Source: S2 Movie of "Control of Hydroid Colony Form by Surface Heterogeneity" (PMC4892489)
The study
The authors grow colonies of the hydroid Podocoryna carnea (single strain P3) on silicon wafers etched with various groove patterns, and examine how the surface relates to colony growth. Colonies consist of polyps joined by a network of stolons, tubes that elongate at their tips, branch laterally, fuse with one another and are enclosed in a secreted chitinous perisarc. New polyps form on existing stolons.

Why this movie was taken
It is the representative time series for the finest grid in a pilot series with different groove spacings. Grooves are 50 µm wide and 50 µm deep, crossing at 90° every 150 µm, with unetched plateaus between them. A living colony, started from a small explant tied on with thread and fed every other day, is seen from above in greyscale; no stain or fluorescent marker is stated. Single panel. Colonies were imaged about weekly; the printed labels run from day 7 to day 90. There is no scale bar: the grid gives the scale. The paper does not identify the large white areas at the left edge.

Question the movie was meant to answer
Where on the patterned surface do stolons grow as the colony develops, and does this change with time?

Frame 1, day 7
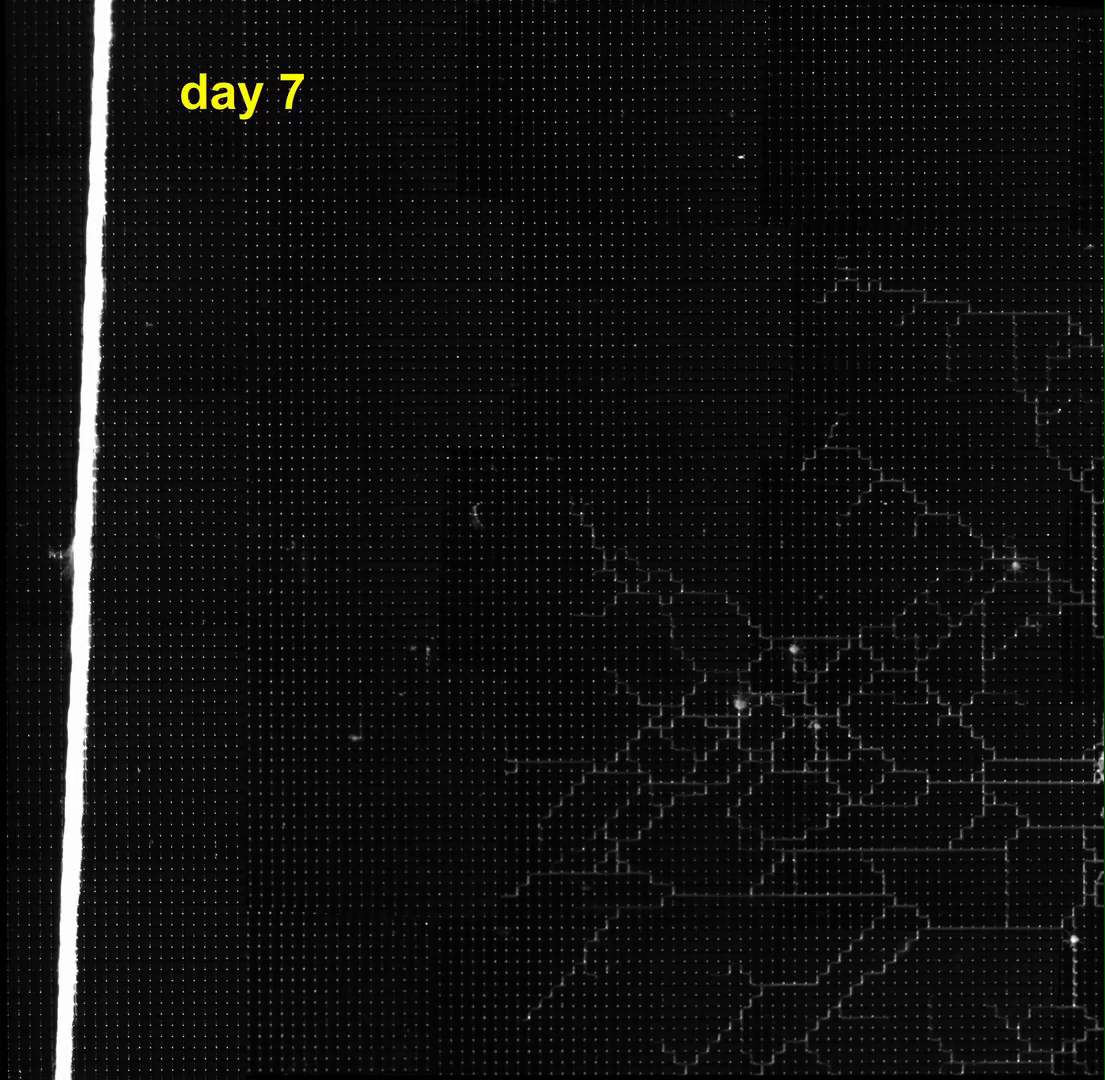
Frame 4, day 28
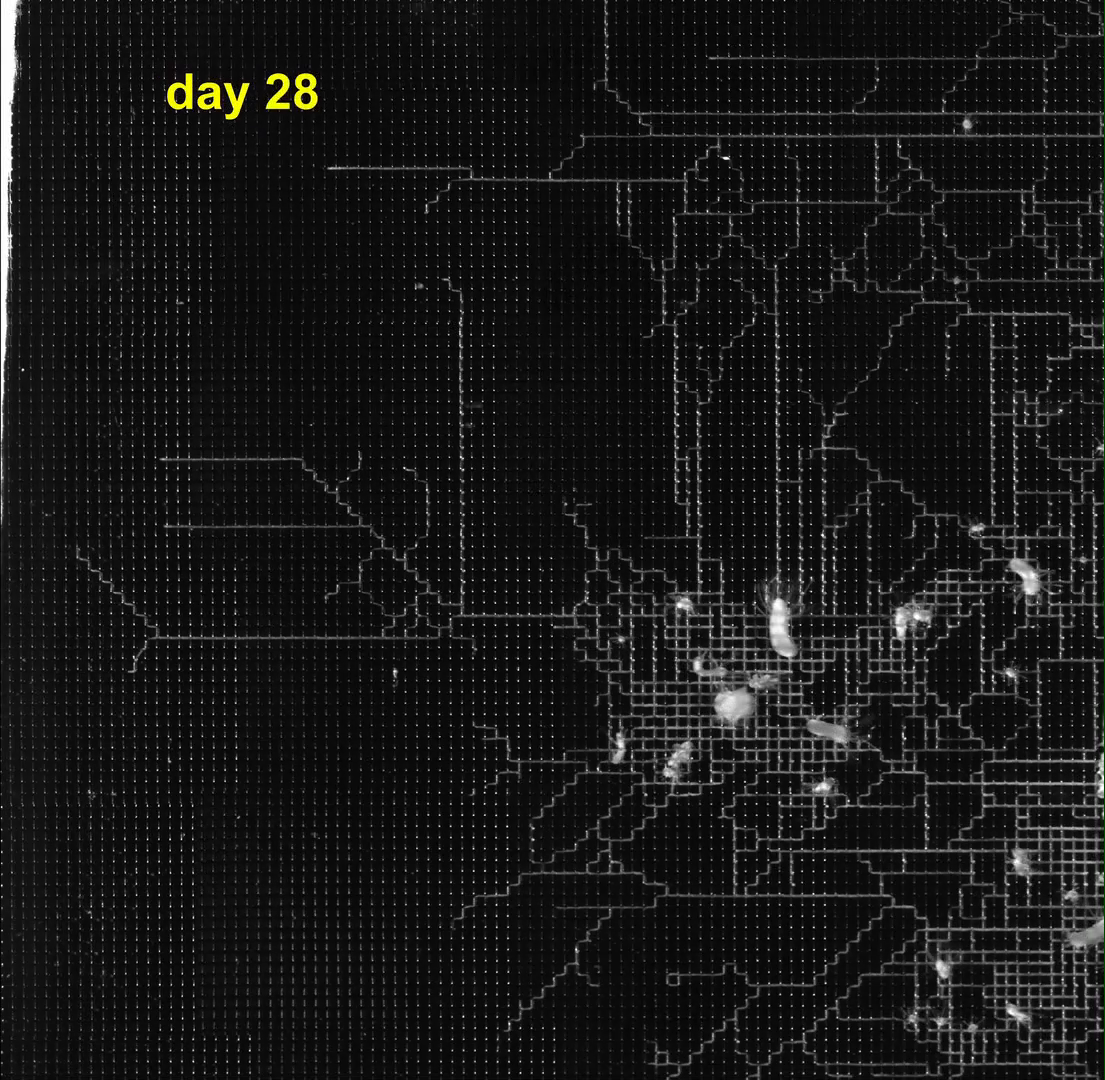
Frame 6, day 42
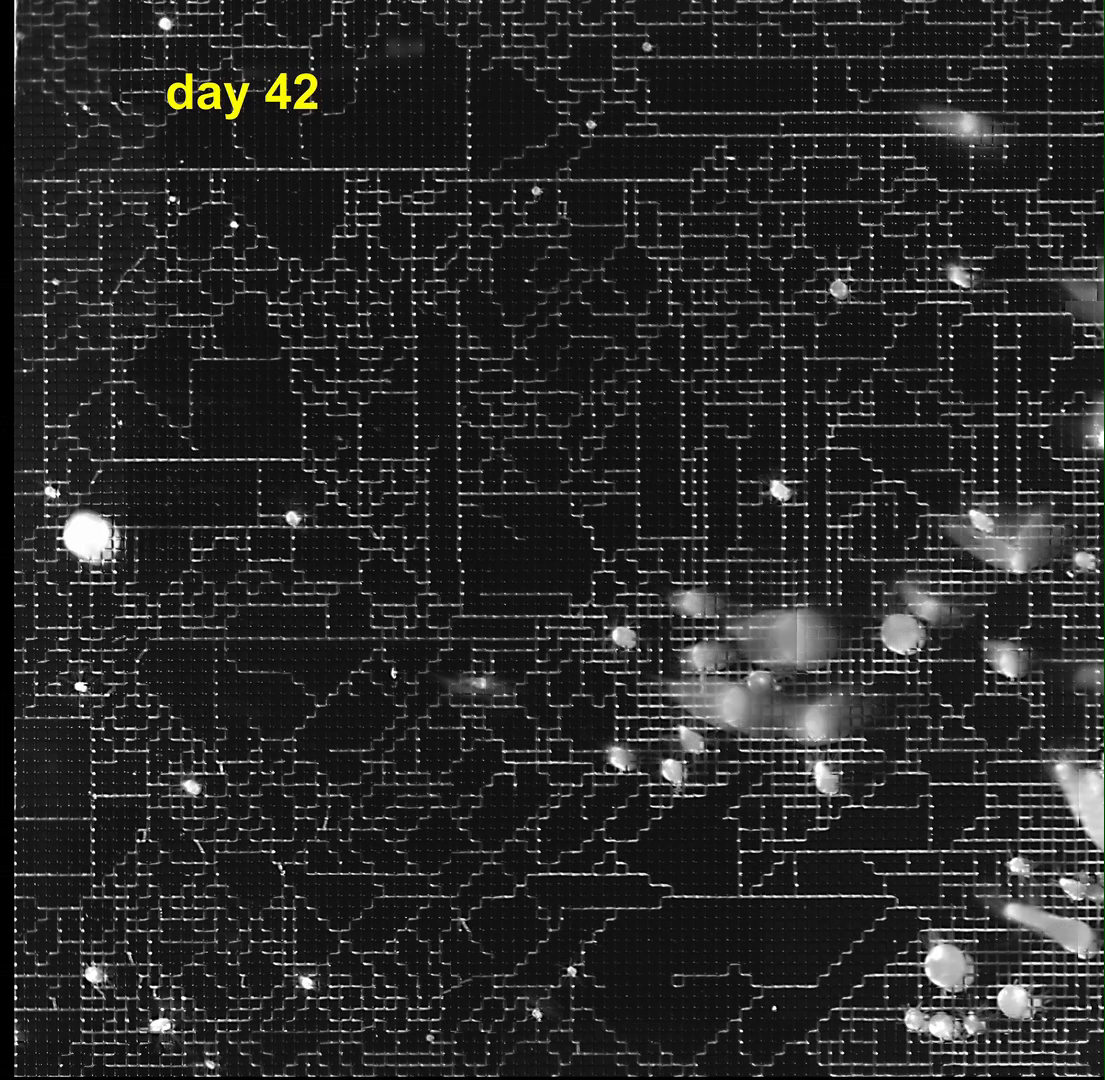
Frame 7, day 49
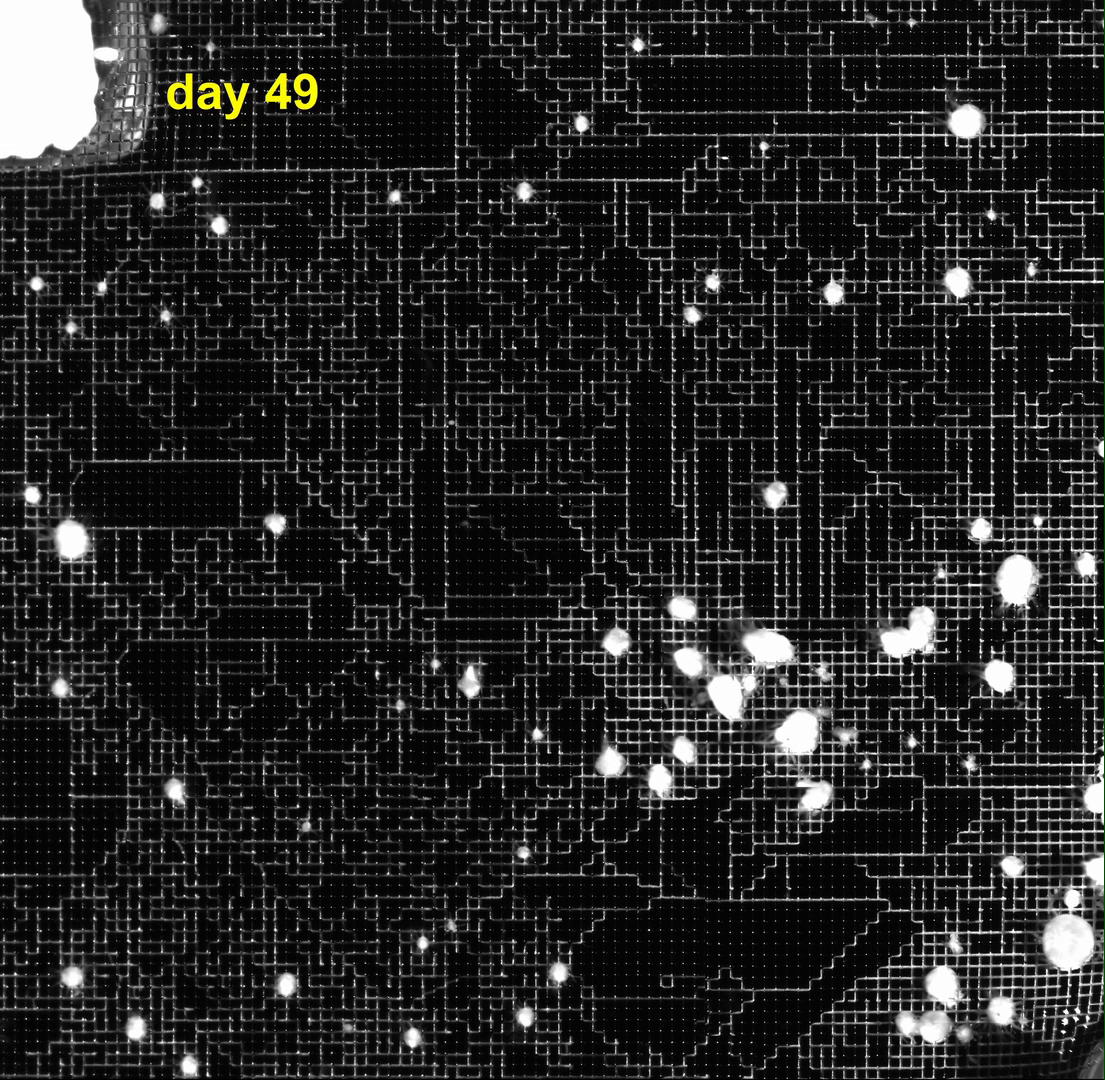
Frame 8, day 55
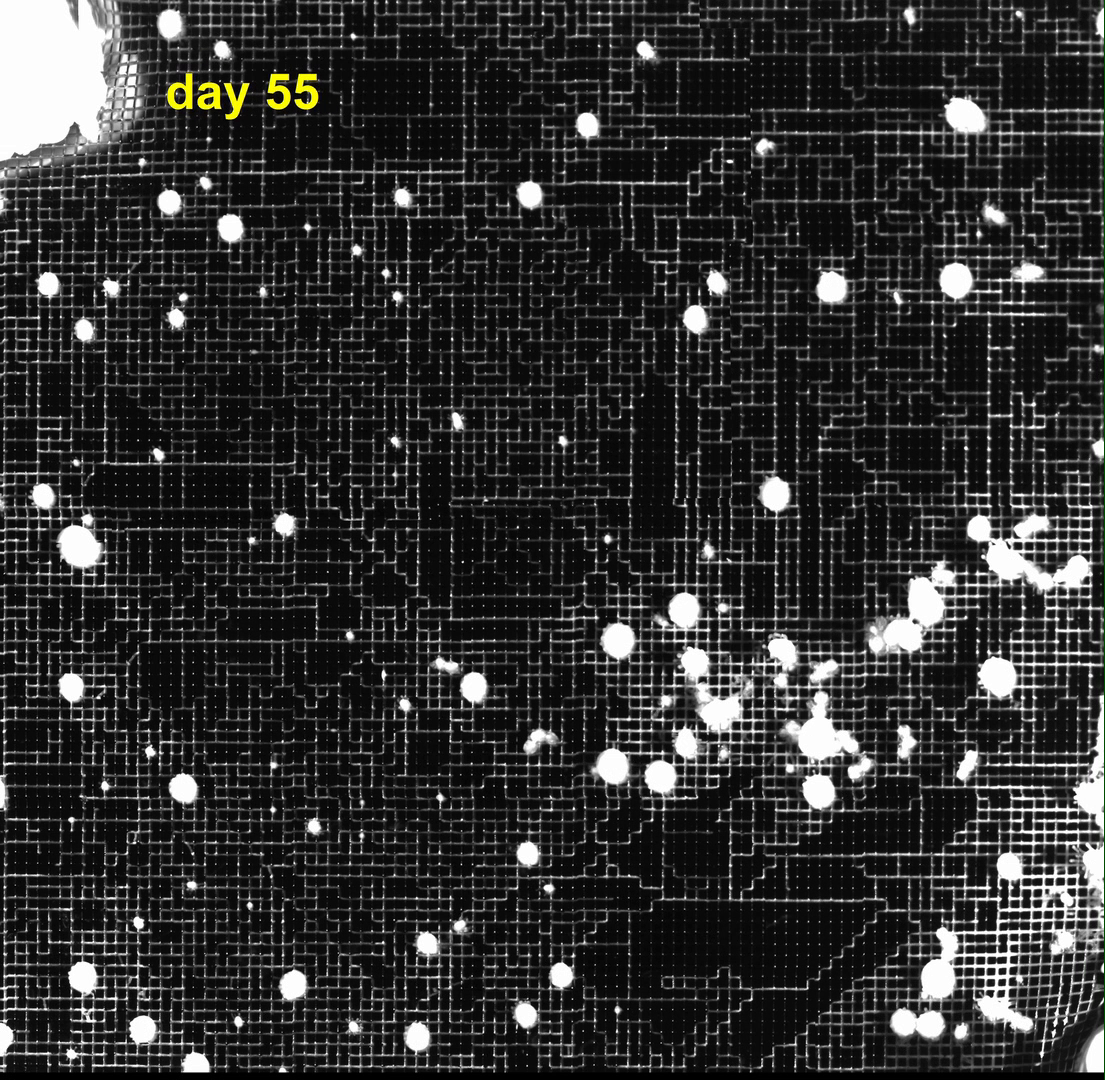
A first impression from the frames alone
Old stolon border stays almost frozen beside empty grooves and active polyps. The frames show a staircase border, partly laid by day 7, that keeps nearly the same path to day 90. Meanwhile the surrounding grid becomes dense mesh and polyps grow a few grid units away. New stolons entered the pocket only from the outlying side and below, up to about day 55. Open space, a guiding groove and nearby polyps are therefore not enough to trigger branching. Established knowledge: hydroid stolons branch laterally, and gastrovascular flow is thought to influence this. Inference: stretches of stolon may lose branching competence, be bypassed by flow, or inhibit laterals. A surface defect or residue inside the pocket remains an alternative, although stolons already lie within it.

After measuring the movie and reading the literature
Bare pocket beside an old stolon loop
In one hydroid colony, part of a bare patch beside tubes laid down in the first week stayed empty for nearly three months, but when such patches are picked in advance this one fills about as expected at first and is simply the largest to survive as branching slows.

The evidence against the reader's idea comes first. A bare pocket exists, but it was noticed because it stayed bare. My first comparison inherited that hindsight: I defined the pocket by its being empty on day 63, so the absence of earlier branches was built in. Defining patches in advance and following them forward corrects this. From day 42 the pocket gained 50 new pocket-facing segments where 50.6 were expected from stolons matched for date, age, polyp distance and junction type. Only after day 55 does it fall behind, with 1 of 249 against 10.4 expected; 6 of 23 other patches were equally uninvaded, though smaller.

What is seen is clear. On a fitted groove lattice, the pocket is the largest bare patch from day 42 and keeps 113-116 intersections from day 55 to 90. Its top line and staircase date from about day 7, but its left side and much of its bottom were added by day 55. An unchanged path means little: only 33 of 2352 early segments anywhere were lost. The lower part continued to fill after day 55, and most of the pocket lies 9-12 grid units from polyps.

The apparent one-sidedness also fails. From day 28 the top line gained 1 of 150 possible junctions below and 3 of 91 above; both are under expectation (9.7 and 6.2). The staircase is also low on both sides. Weekly images cannot separate outgoing branches from arriving tips.

The ordinary account is fusion plus maturation. The authors state that tips fuse with stolon flanks and that further branching is suppressed in mature networks. I find the second in numbers: old stolon far from polyps drops from 0.10-0.12 events per interval to 0.01-0.05 after day 55, while stolon beside polyps stays active. A large loop not filled by then is left bare.

A residue remains. Old stolons around the pocket are the quietest in the field (0.013 against a median 0.073). Local underfeeding could do this, as in half-fed Podocoryna, and so could the wafer surface; dot brightness gives a mixed answer. Neither flow, cutting, nor re-seeding can be tested here. S1 and S3 do not decide it.

The paper shows this region in Fig 7C and apparently its loop in Fig 11I, for zig-zag and turning behaviour. Persistence is not discussed. I judge the pocket real, the special mechanism unsupported, and the finding of low interest.

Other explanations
1. Local shortage of flow or food makes this area quiet (about 10% as an additional real cause). For: underfed Podocoryna regions keep elongating but suppress laterals (PMC4567339); border brightness falls to the 25th-35th percentile at days 83-90. Against: brightness is ordinary to day 70; flow not seen.
2. Substrate defect or residue (about 6%). For: quiet on several neighbouring stolons; one wafer. Against: day-7 dot brightness 68.4 versus 67.6 in nearby bare grid filled later. On day 2 of the series (day 14) it was lower, 81.1 versus 93.4, and on day 28 higher, 119.3 versus 103.5, so the evidence is mixed and illumination-dependent. Chemistry not visible. Needs re-seeding of the wafer.
3. Stretch-specific loss of competence or lateral inhibition (about 4%). For: top line below 1 of 150, staircase 0 of 112. Against: prospective rate normal from day 42; other sides also low; other patches equally uninvaded. Needs cutting or grafting.
4. Measurement artefact: rejected for the pocket itself, visible by eye in all frames.
5. Laterals that start and retract between images: not testable at 6-14 day spacing.

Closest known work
PMC4892489 (source, opened): shows the region and states fusion and suppressed branching in mature dense networks. Left as new: only the measured history of one pocket.
PMC4567339 (opened): same strain P3; its discussion cites Crowell, Braverman, and Bumann and Buss for suppressed lateral branching in starved colonies or the unfed half. Same: local lack of laterals. Differs: feeding was manipulated there; here local nutrition is unknown. Those primary papers were not opened.
PMC4582120 (opened by keyword): polyp-stolon valves, no branching map. PMC4659590 and PMC3743812: abstracts only.

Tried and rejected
Hindsight comparison, 1 of 476 versus 36-42 expected: withdrawn as biased (corrected in 40). One-sided top line (5 to 10 junctions above, 0 below): withdrawn, since new events are 3 of 91 above and 1 of 150 below, both under expectation. Frozen path as the anomaly: rejected, 33 of 2352 segments lost. Clear age effect: only partial; within a frame the youngest stolon branches more at days 35-55, but there is no consistent order later. Faded border: not supported before day 83. Etch defect: not shown, mixed dot brightness. S1 distance test: uninformative. Strip labelling failed in a check, so its patch size comes from a check.

